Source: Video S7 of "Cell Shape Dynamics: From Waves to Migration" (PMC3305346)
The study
The authors film single cells of the social amoeba Dictyostelium discoideum, extract each cell's outline with a snake (active contour) algorithm, and measure how local shape and boundary motion change over time.

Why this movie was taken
To follow the shape of a single aca− cell over a long period on a surface. These cells lack adenylyl cyclase A, so they do not produce cAMP, and are more quiescent than wild type. Cells were normally starved (developed) for 5 hours. The movie is a single panel, apparently phase contrast (40× objective), chosen because small protrusions are easier to see than in fluorescence. The coloured line is the computed outline, not a stain: its colour gives local boundary curvature, with red for strongly outward-curved stretches. Images in this set were taken every 2 or 4 s; the exact interval here is not stated and many frames are duplicates. Duration 43 min. Scale bar (yellow) 5 µm.

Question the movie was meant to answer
How do the cell's overall shape, its position and the pattern of curvature along its outline behave over time, and are any changes related?

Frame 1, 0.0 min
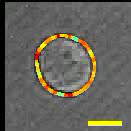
A Dictyostelium amoeba gets its shape from the actin cortex beneath its membrane. Branched actin networks, largely nucleated by Arp2/3, push protrusions outward, myosin II contracts the cortex at the sides and rear, and membrane-cortex attachment and tension keep the surface smooth. In polarised cells, these activities separate into a protruding front and a retracting back, and traction on the surface turns shape change into movement. Starvation normally drives this polarisation, helped by cAMP that cells make and relay to one another. This aca− cell cannot make that signal with adenylyl cyclase A, so the movie probes what its cortex does with little or no self-made cue: whether it stays round, elongates or travels, and whether regions of high curvature stay put or move along the edge.

At the start the cell is unpolarised. It is nearly circular, about 9 µm across, with no pseudopod, tapered tail or evident front. Strongly convex stretches are short and scattered around the perimeter, separated by flatter ones, so the cortex probably carries only small, dispersed bumps, though some of this fine variation may be outline noise. A single frame cannot show whether they move, nor how firmly the cell adheres.

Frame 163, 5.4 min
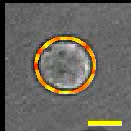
The amoeba stays quiescent, without a pseudopod, tail or net movement. Although the view is centred on the cell, the recording's edge shifts by well under 1 µm relative to it, so the cell has barely moved.

From about 0.4 to 3.3 min the outline is wider (9.5 rather than 9.1 µm long) and faintly angular, with blunt, strongly convex corners near its top and right side. The background is dimmer in exactly these frames and brightens again as the cell narrows, so a focus or lamp change probably explains most of this apparent swelling. The corners change within about a minute and none grows into a pseudopod; they may be weak actin pushes checked by cortical tension, or fitting noise.

A slower loss of outlined area, from about 59 to 56 µm² between 4 and 5 min, comes under steady background brightness, while the interior brightens slightly relative to it. This fits mild rounding from higher myosin-based tension or reduced spreading.

A haloed neighbour passes within a few micrometres around 3.2 min, yet no protrusion follows, so proximity alone does not wake this cortex.

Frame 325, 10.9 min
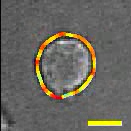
The amoeba begins to break its symmetry, repeatedly pushing out one sector of its cortex but not yet holding a front. It stays nearly round until about 8.2 min, when its lower edge becomes more convex. By 9.1 min that sector forms a blunt, strongly curved point flanked by flattened, locally concave edges. The point is largely gone at 10.0 min, leaving only a faint convex remnant, and at 10.9 min there is one again, stretching the cell to nearly 10 µm long.

Recurrence in nearly the same place suggests that a locally weakened cortex or lingering actin-promoting activity favours this site. At 9.1 min the point looks clear beside the granular body, which fits an actin-filled, organelle-poor protrusion or a bleb. The cell's centre shifts well under 1 µm, partly through the shape change itself.

A neighbouring cell comes within a few micrometres on this side without visible contact; whether it provides a cue is unknown.

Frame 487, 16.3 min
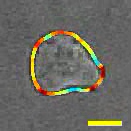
The amoeba spreads and sustains a protrusion for several minutes, then replaces it with another about a quarter-turn away: it can polarise but does not yet keep one front. By 11.2 min the lower sector is a short, granule-poor lobe with concave flanks. Despite a brief shortening, it stretches the cell to over 12 µm at 14.5 min, with a blunt, two-cornered tip. The outlined area rises from about 62 to 73 µm² by 12.5 min under steady background brightness, and the granular body dims, so the cell is probably flattening and adhering more widely rather than just changing shape.

By 15.4 min this protrusion is shortening while a bulge with a similar pair of convex corners emerges on the right, then broadens by 16.3 min. Position follows shape. Judged by the recording's edge, the cell's centre drifts leftward by about 0.9 µm as the first protrusion extends, then reverses toward the new one. Two actin-driven sites probably compete for shared components or through cortical tension.

A neighbour lies within a few micrometres of the first lobe until about 13 min but is out of view before that lobe peaks, so its continued proximity is not needed, though it may have acted as a trigger.

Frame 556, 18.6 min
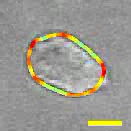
The amoeba now keeps its protrusive activity on one side, remodelling the front rather than starting again elsewhere. Around 17.1 min the bulge on the right splits into two strongly convex corners with a sharply concave notch between them. The notch vanishes and the upper corner flattens within seconds, soon after a brightness step, so focus may exaggerate the speed. The lower corner then extends by 17.9 min into a blunt point with a concave flank. Tip splitting is common in Dictyostelium, where in most splits the body flows into the new pseudopod and the old one merges with it (PMC2668753); here competition for actin nucleators probably decides the winner.

The advantage soon reverses. The tip is two-cornered again by 18.1 min, and by 18.4 to 18.5 min the right-hand corner is the one that juts out, with concave cortex on both sides. At 18.6 min the front looks broader, but that frame is briefly overbright and its outline sits slightly off the cell, so a real loss of the notch is doubtful. The cell is now egg-shaped, about 12 µm long, with flattened flanks and a convex corner at the opposite end. This is the clearest front-back axis so far. Net travel cannot be judged in this centred view.

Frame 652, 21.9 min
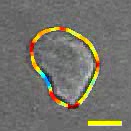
The amoeba keeps its protrusive half but steers within it, as two corners of the same front alternate. At 19.2 min the broad front still carries both corners, and by 19.7 min a deep concave notch separates a blunt right-hand corner from a narrow lower point. The lower point dominates at 20.2 min, but by 20.8 min it has rounded off and the right corner is sharp again. The lower site then regrows from 21.3 min, drawing out a tapered lobe with a strongly concave flank by 21.9 min, while the right corner becomes a weak shoulder. The long axis turns by roughly 40°, with length still near 12 µm.

This supports competing branches, but losing is reversible: actin-promoting activity probably lingers at a retracted site. The opposite end stays broad, with small, short-lived corners around 20 to 21 min but no drawn-out tail, so rear contraction seems weakly focused. The concave flank could reflect myosin II contraction or simply the lobe's neck. Net travel remains unresolved.

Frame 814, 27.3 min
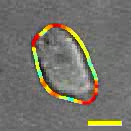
The amoeba now holds a stable long axis, with strongly convex cortex gathering at its two ends and flatter or concave cortex along its flanks. The lobe broadens by 22.8 min, and by 23.7 min its neck has largely straightened. The cell narrows to about 7.5 µm and stays roughly 12 to 13 µm long, which fits flank tension confining protrusion to the poles.

The lower, leading end steers by branching in a loose rhythm: its tip swings rightward at about 24.1, 25.8 and 27.3 min and back in between, roughly every 1.6 min. The extra corner on the right flank at 26.3 min, set above a notch, is one such branch. Convex and concave stretches also drift from this end toward the opposite one on both flanks, by about 0.7 to 1.2 µm every 12 s. Either features anchored to the surface are left behind as the cell advances, or a cortical wave runs rearward; the centred view cannot tell.

The opposite end shows a small two-cornered notch at 24.6 and 26.3 min, which probably reflects uneven rear retraction, although a weak rival protrusion is possible. A haloed neighbour appears to the right at 24.5 min, but guidance by it is unproven. Net travel remains unresolved.

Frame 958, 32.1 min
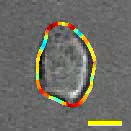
The amoeba keeps its long axis and protrudes mainly from its lower half, while the upper pole hardly turns: its most outlying point wanders by about 7°, the lower tip by about 19°. A haloed neighbour comes very close at 28.1 min; the sharp corner facing it may be the outline drawn toward its halo. As it leaves, a corner on the right flank at 28.4 min becomes a narrow, granule-poor lobe about 3 µm long at 28.5 min and is gone by 28.7 min. This could be a failed pseudopod, a bleb or a brief tether; contact is not shown.

At 28.8 min a blunt lobe sits at the lower left, below a deeply concave notch. The notch shifts 1 to 2 µm up the left flank and fades by 29.7 min as the lobe merges into the body. Meanwhile the lower tip tapers and takes the cell to nearly 15 µm at 29.1 min.

The cell then shortens to about 11 µm by 31.3 min and stretches again to about 12.5 µm by 32.1 min, when the upper end is a blunt, clear cap with concave flanks. It reshapes without sending out a side lobe, so it is more likely a rear being drawn in than a second front, though a rival protrusion is not excluded. Net travel remains unresolved.

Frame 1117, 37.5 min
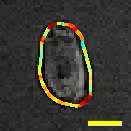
The amoeba stays elongated, and its lower pole turns by swapping branches while the upper pole stays in place. The lower end is two-cornered by 34.2 min, and at 34.4 min one corner becomes a lobe jutting about 1.5 µm to the right above a flat base, with a deep notch behind it. Granular cytoplasm enters, and by 34.8 min the cell is bent like a bean. By 35.7 min a lower lobe dominates, and the earlier one remains as a shoulder across a deep notch. The cell compacts to about 11 µm at 36.3 min, then a tapered tip stretches it to nearly 14 µm at 36.7 min. By 37.5 min a sharp corner stands at the lower right.

This again fits competing actin-driven branches. Between 33 and 37.5 min, concave and convex stretches on both flanks move from the lower toward the upper pole by about 1 to 1.2 µm every 12 s. This shared direction marks the lower pole as the front, with the upper cap, though it alternates between blunt and pointed, as the likely rear. Surface-anchored features passed by an advancing cell would look the same as a cortical wave, so net travel remains unresolved. The last frame is darker overall, so its dim interior does not indicate thinning.

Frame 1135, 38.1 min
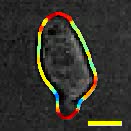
The amoeba reaches its greatest length so far, from about 12.5 to 15.5 µm in under a minute, by building one protrusion from the end of another at its lower pole. By 37.6 to 37.7 min this pole has pushed out a broad, two-cornered lobe with a concave left flank. A second notch then forms closer to the tip at 37.8 min, and the older one fades as the left shoulder is smoothed into the body.

From 37.9 min the tip narrows and grows into a lobe about 3.5 µm wide, with concave cortex on both sides of its neck. A rival corner on the right sharpens around 37.9 to 38.0 min, then rounds into a shoulder as this lobe extends. The granular body stops near the neck, which fits a pseudopod filled with branched actin; a bleb is less likely, as these usually expand within seconds. The upper end becomes a smooth, narrow, convex cap, probably under rear tension, but its retraction is not shown and net travel remains unresolved.

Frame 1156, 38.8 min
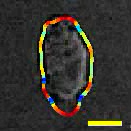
The amoeba now converts its protrusion into body: cytoplasm moves into the lobe, then fresh protrusions form at the same pole. Granules reach the lobe by 38.2 min and the neck widens until 38.4 to 38.5 min, when the lower end is a broad tip with a sharp right corner. Length falls slightly, from about 15.5 to 14.5 µm.

As the neck opens, the right shoulder and the concavities on both sides shift about 1 to 3 µm toward the upper end relative to the cell. This continues the rearward movement of curvature already present along the flanks, and here it can be followed from one identified protrusion. These features may be staying fixed to the surface while the cell advances, or travelling as a cortical wave; the centred view cannot separate the two.

A small side lobe juts from the lower left by 38.7 min and is a low shoulder by 38.8 min, when a granule-poor tip forms beside it. Such speed fits either a bleb or a short-lived actin branch. The upper end is blunter and slanted, without a drawn-out tail.

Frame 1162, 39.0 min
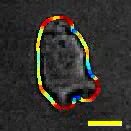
The amoeba splits its lower pole into two competing branches and begins to turn: the right shoulder left by the previous protrusion grows out again while the lower tip stalls. First the shoulder sharpens above a deepening notch, and the left side lobe flattens into the body. By 38.9 min the shoulder has become a blunt lobe about 3.5 µm wide, with strongly concave cortex on both sides, and the cell has widened there by roughly 1.5 µm. The lower tip is blunter, and the cell shortens from about 14.5 to 13.5 µm.

This again fits lingering actin-promoting activity in recently used cortex. Grainy cytoplasm already reaches into the lobe, leaving a thin dark margin, and the growth rate suits a branched-actin pseudopod, although a bleb cannot be excluded at this sampling.

The upper end rounds into a cap with a new concave notch on its right side, either a constricting rear or a weak rival protrusion. Net travel remains unresolved.

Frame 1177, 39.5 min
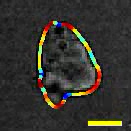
The amoeba first merges its two competing branches into one broad front, then breaks that front again by pushing out a new branch on the opposite side. By 39.1 min the lower tip has pulled back, the notch between the branches has nearly filled, and the right lobe dominates. Grainy cytoplasm moves into this lobe and its neck opens, leaving a shorter, triangular cell (about 11 µm long at 39.4 min, down from 13.5).

A strongly convex corner sharpens at the lower left by 39.4 min, and by 39.5 min it juts out about 2 µm as a granule-poor lobe with a deep notch on its right. It arises at or just beside the recently retracted tip, again fitting easily reactivated cortex. Growth within several seconds makes a bleb plausible, though a fast actin pseudopod fits too.

The upper end narrows and its right-hand notch vanishes; a new one persists at its top from 39.3 min, probably reflecting uneven rear contraction. Net travel remains unresolved.

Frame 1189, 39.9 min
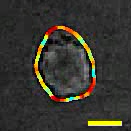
The amoeba turns its newest protrusion into part of a compact body, absorbing it within about 25 s. At 39.5 min the lobe first narrows to about 2.5 µm with concave cortex on both sides. By 39.7 min its neck has widened, and granular cytoplasm reaches into it as the tip becomes blunt and two-cornered. By 39.9 min the lobe has merged into a broad lower end with convex corners at left and right, and the cell has shortened from nearly 13 to about 11 µm.

Filling by cytoplasm argues against simple retraction, though some pull-back may contribute. Both a stabilised bleb and an actin pseudopod could fill this way, so its origin stays open.

The upper cap loses its notches and rounds off, while the granular body withdraws from it toward the lower pole. Contraction at the top probably helps push cytoplasm forward, a hint that this end is acting as a rear, but net travel remains unresolved.

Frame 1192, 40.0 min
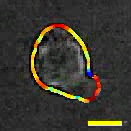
The amoeba switches its active branch back to the right, pushing a new lobe from the convex corner already there as the competing left corner weakens. Within several seconds this lobe reaches roughly 1.5 to 2 µm beyond the body, about 4 µm wide, and the mildly concave site above it deepens into a sharp notch. The cell lengthens from about 11 to over 12 µm. The left corner rounds and seems to pull back by more than the recentring of the view explains, leaving a straight lower edge.

Right-hand lobe, left-hand lobe, then right again, each about half a minute apart, resembles the alternating pseudopod splitting known in other Dictyostelium cells, so steering within one front is probably continuing. The lobe is still clear of granules, which fits a young actin pseudopod or a bleb, and its speed does not decide between them. The opposite end stays smoothly rounded, consistent with a rear under tension, but net travel remains unresolved.

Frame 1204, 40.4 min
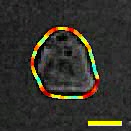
The amoeba absorbs and partly withdraws its right lobe, while its left corner regains ground. The lobe first extends almost another micrometre, taking the cell to about 13 µm. Grainy cytoplasm fills the lobe and its neck opens by 40.2 min, after which the cell shortens to about 11 µm. The recording's right-hand edge enters view only at 40.1 min, as the lobe peaks, and leaves again a few seconds later. The cell's centre therefore moves slightly toward the lobe and then back, by under 1 µm, so filling goes together with real pull-back and this protrusion yields almost no travel, probably because it adhered weakly or cortical tension pulled it in. That edge lies about 9 µm from the cell's centre. The cell began about as close to the left edge, so if the recording window was fixed it has crossed it sideways since then.

The notch becomes shallow at nearly the same place on the surface, so here curvature fades rather than clearly travelling. The left corner sharpens and advances slightly, weakly continuing the alternation. The upper cap, pulled in slightly, flattens between two blunt corners, consistent with uneven contraction there.

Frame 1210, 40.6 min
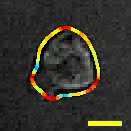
The amoeba swings its protrusive activity back to the left, first becoming smoother and more compact for a few seconds, then pushing out a broad lobe from the left corner that had been regaining ground. Lobes at about 39.5 min (left), 40.0 min (right) and now 40.5 min (left) strengthen the case for half-minute alternation within one front.

The lobe's edge advances only about 1 µm, and the flanking cortex pulls in slightly, so the new concavities on both sides reflect both extension and a forming neck. It is nearly 6 µm wide, two-cornered and poor in granules, fitting a young actin pseudopod, though its rapid appearance leaves a bleb possible.

A strongly convex site on the left flank appears to shift about 2 µm along the edge to become the lobe's upper corner, but a new corner replacing it is also possible. The right corner's notch vanishes, and the upper cap's two corners give way to one, probably under renewed rear tension.

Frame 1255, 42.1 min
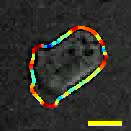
The amoeba commits to its left-hand side for more than a minute, keeping one leading region while branching within it. The lobe fills with granular cytoplasm by 40.8 min, and by 41.1 min it is a smooth, tapered end. A blurred, probably out-of-focus neighbour shadows the left tip at 41.2 min, without provable contact. Just afterwards, by 41.3 min, the cell stretches from under 12 to over 13.5 µm as the right corner pushes out as well as the left one; a link to the neighbour is only a guess. This near-simultaneous activity weakens my earlier case for regular half-minute alternation.

The left tip then splits: a deep notch separates its corners at 41.6 min, and the upper branch dominates by 41.8 min, with a strongly concave flank above it. The upper corner meanwhile shifts along the edge, away from the lower left, and by 42.1 min the concavity above it is shallower. A granule-poor lobe now grows at the lower left, so the branch that fell behind probably reactivates as actin assembly shifts back.

The right lobe is absorbed into the broad opposite end, whose small notch suggests uneven contraction rather than a drawn-out tail. The long axis has turned toward the left front; net travel remains unresolved.

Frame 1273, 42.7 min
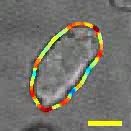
The amoeba re-forms one broad leading end, then steers it by favouring a lower branch over a left one. The upper-left corner has gone by 42.2 min and its concave flank straightens, so the lobe merges into a flat, two-cornered front. The left corner sharpens at 42.4 min and then rounds off, while the lower corner extends beside a new notch from 42.5 min, stretching the cell from about 13 to 15 µm. By 42.7 min the tip has broadened and filled with granular cytoplasm, leaving a 14 µm ellipse with its axis turned about 20°.

As the tip advances, this notch shifts about 2.5 µm rearward relative to the cell, and the left corner drifts up its flank. This strengthens the evidence for moving curvature, though features anchored to the surface would look the same in a centred view.

The opposite cap loses its notch, probably under rear tension. A neighbour lies within about 1 to 2 µm of the tip, but guidance is unproven, and net travel remains unresolved.

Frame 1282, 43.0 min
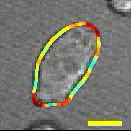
The amoeba ends the movie still elongated, at about 14 µm, but reshapes its lower front by merging old corners and then opening a new pair. The left and lower convex corners draw together into one strong corner by 42.9 min. By 43.0 min a second corner has sharpened to its right, across a flat, slightly concave edge. This again looks like a front splitting, probably from actin-driven growth at two sites. The lower-right notch flattens by 42.8 min, while the concavity higher on that flank moves about 1 µm toward the upper end, again consistent with surface anchoring or a travelling wave. The upper cap becomes a smoother arc, consistent with rear tension.

The recording's lower edge just enters view, so the cell's centre has probably shifted slightly toward this front. Two neighbours lie nearby without visible contact. Over 43 min, a round, quiescent cell became elongated with high curvature mainly at its poles, although total travel cannot be measured in this centred view.

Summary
The amoeba's shape comes from competition between actin-driven protrusion and a contractile cortex, presumably driven by myosin II; neither protein is labelled here. Until about 8 min the cortex holds the cell nearly round, about 9 µm across; the slight widening between 0.4 and 3.3 min mostly follows a brightness change. From 9 to 11 min one sector protrudes repeatedly. The cell then spreads, its outlined area rising from about 56 to 73 µm² by 12.5 min, and stretches past 12 µm before a second site takes over (15 to 16 min). From 18 min it is egg-shaped and steers by splitting its front, with branches growing, losing and restarting. By 27 min it holds a long axis: the lower pole keeps branching, while the upper pole stays nearly fixed and is probably the rear. After 38 min granule-poor lobes form at the lower pole within seconds to tens of seconds. Most fill with granular cytoplasm and merge into the body, though some pull back. The cell reaches about 15.5 µm at 38.1 min, becomes compact near 40 min, repolarises leftward and ends at 14 µm, without a drawn-out tail.

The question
Shape is clear: round until about 8 min, lobed at 11 to 22 min, elongated later. Curvature changes with it. While the cell is round, convex bumps are scattered and brief, with no consistent drift. After it elongates, strong convexity gathers at the poles, and bands of curvature move from the leading pole toward the other along both flanks, by about 0.7 to 1.2 µm every 12 s at 22 to 28 and 33 to 37.5 min and faster after 40.5 min. A second aca− cell in the same study, measured the same way, has no consistent drift while round and shows drift in some periods after elongating. Position is known only in part. The cell moves under 1 µm while round. The recording's top and left edges border it at first, the right edge at 40.1 min and the bottom edge at 43.0 min, so if the window was fixed it crossed toward the opposite corner, by an unknown distance. Elongation, moving curvature and travel thus probably begin together, but one centred view cannot show cause, or whether the bands move over the surface or stay on it.

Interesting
1. The cell leaves quiescence without adenylyl cyclase A, although aca− cells have been described as rounded and virtually immobile (PMC3316131). A neighbour's close pass at 3.2 min provoked nothing, whereas passes at 8 to 12 min coincided with the first protrusions. The cortex may be spontaneously excitable, or signals from neighbours or gradual surface adhesion may trigger it; the rise in area hints at adhesion. I am confident of the change, not its cause. Test: film isolated aca− cells under flow, with an actin reporter and adhesion imaging.

2. Recently used cortex often protrudes again, as at the right shoulder near 38.9 min and the lower left near 39.5 min, and at 24 to 27 min the tip swings sideways about every 1.6 min. Local Ras, Scar/WAVE or actin activity may linger, or the cortex there may be weak. Moderately sure. Test: image these reporters, compare reuse with chance, and repeat in Scar/WAVE mutants.

3. Granule-poor lobes appear quickly, then either become body or pull back, as partly happens at 40.4 min. In starved Dictyostelium, pseudopods grow for about 13 s and some 40% are lost (PMC2668753), whereas blebs typically appear in under a second (PMC5051935), so growth over many seconds favours pseudopods. Adhesion may decide their fate. I am sure of the sequence, unsure of the mechanism. Test: fast imaging of F-actin and membrane, with interference reflection microscopy for adhesion, which would also show whether moving curvature is surface-anchored.

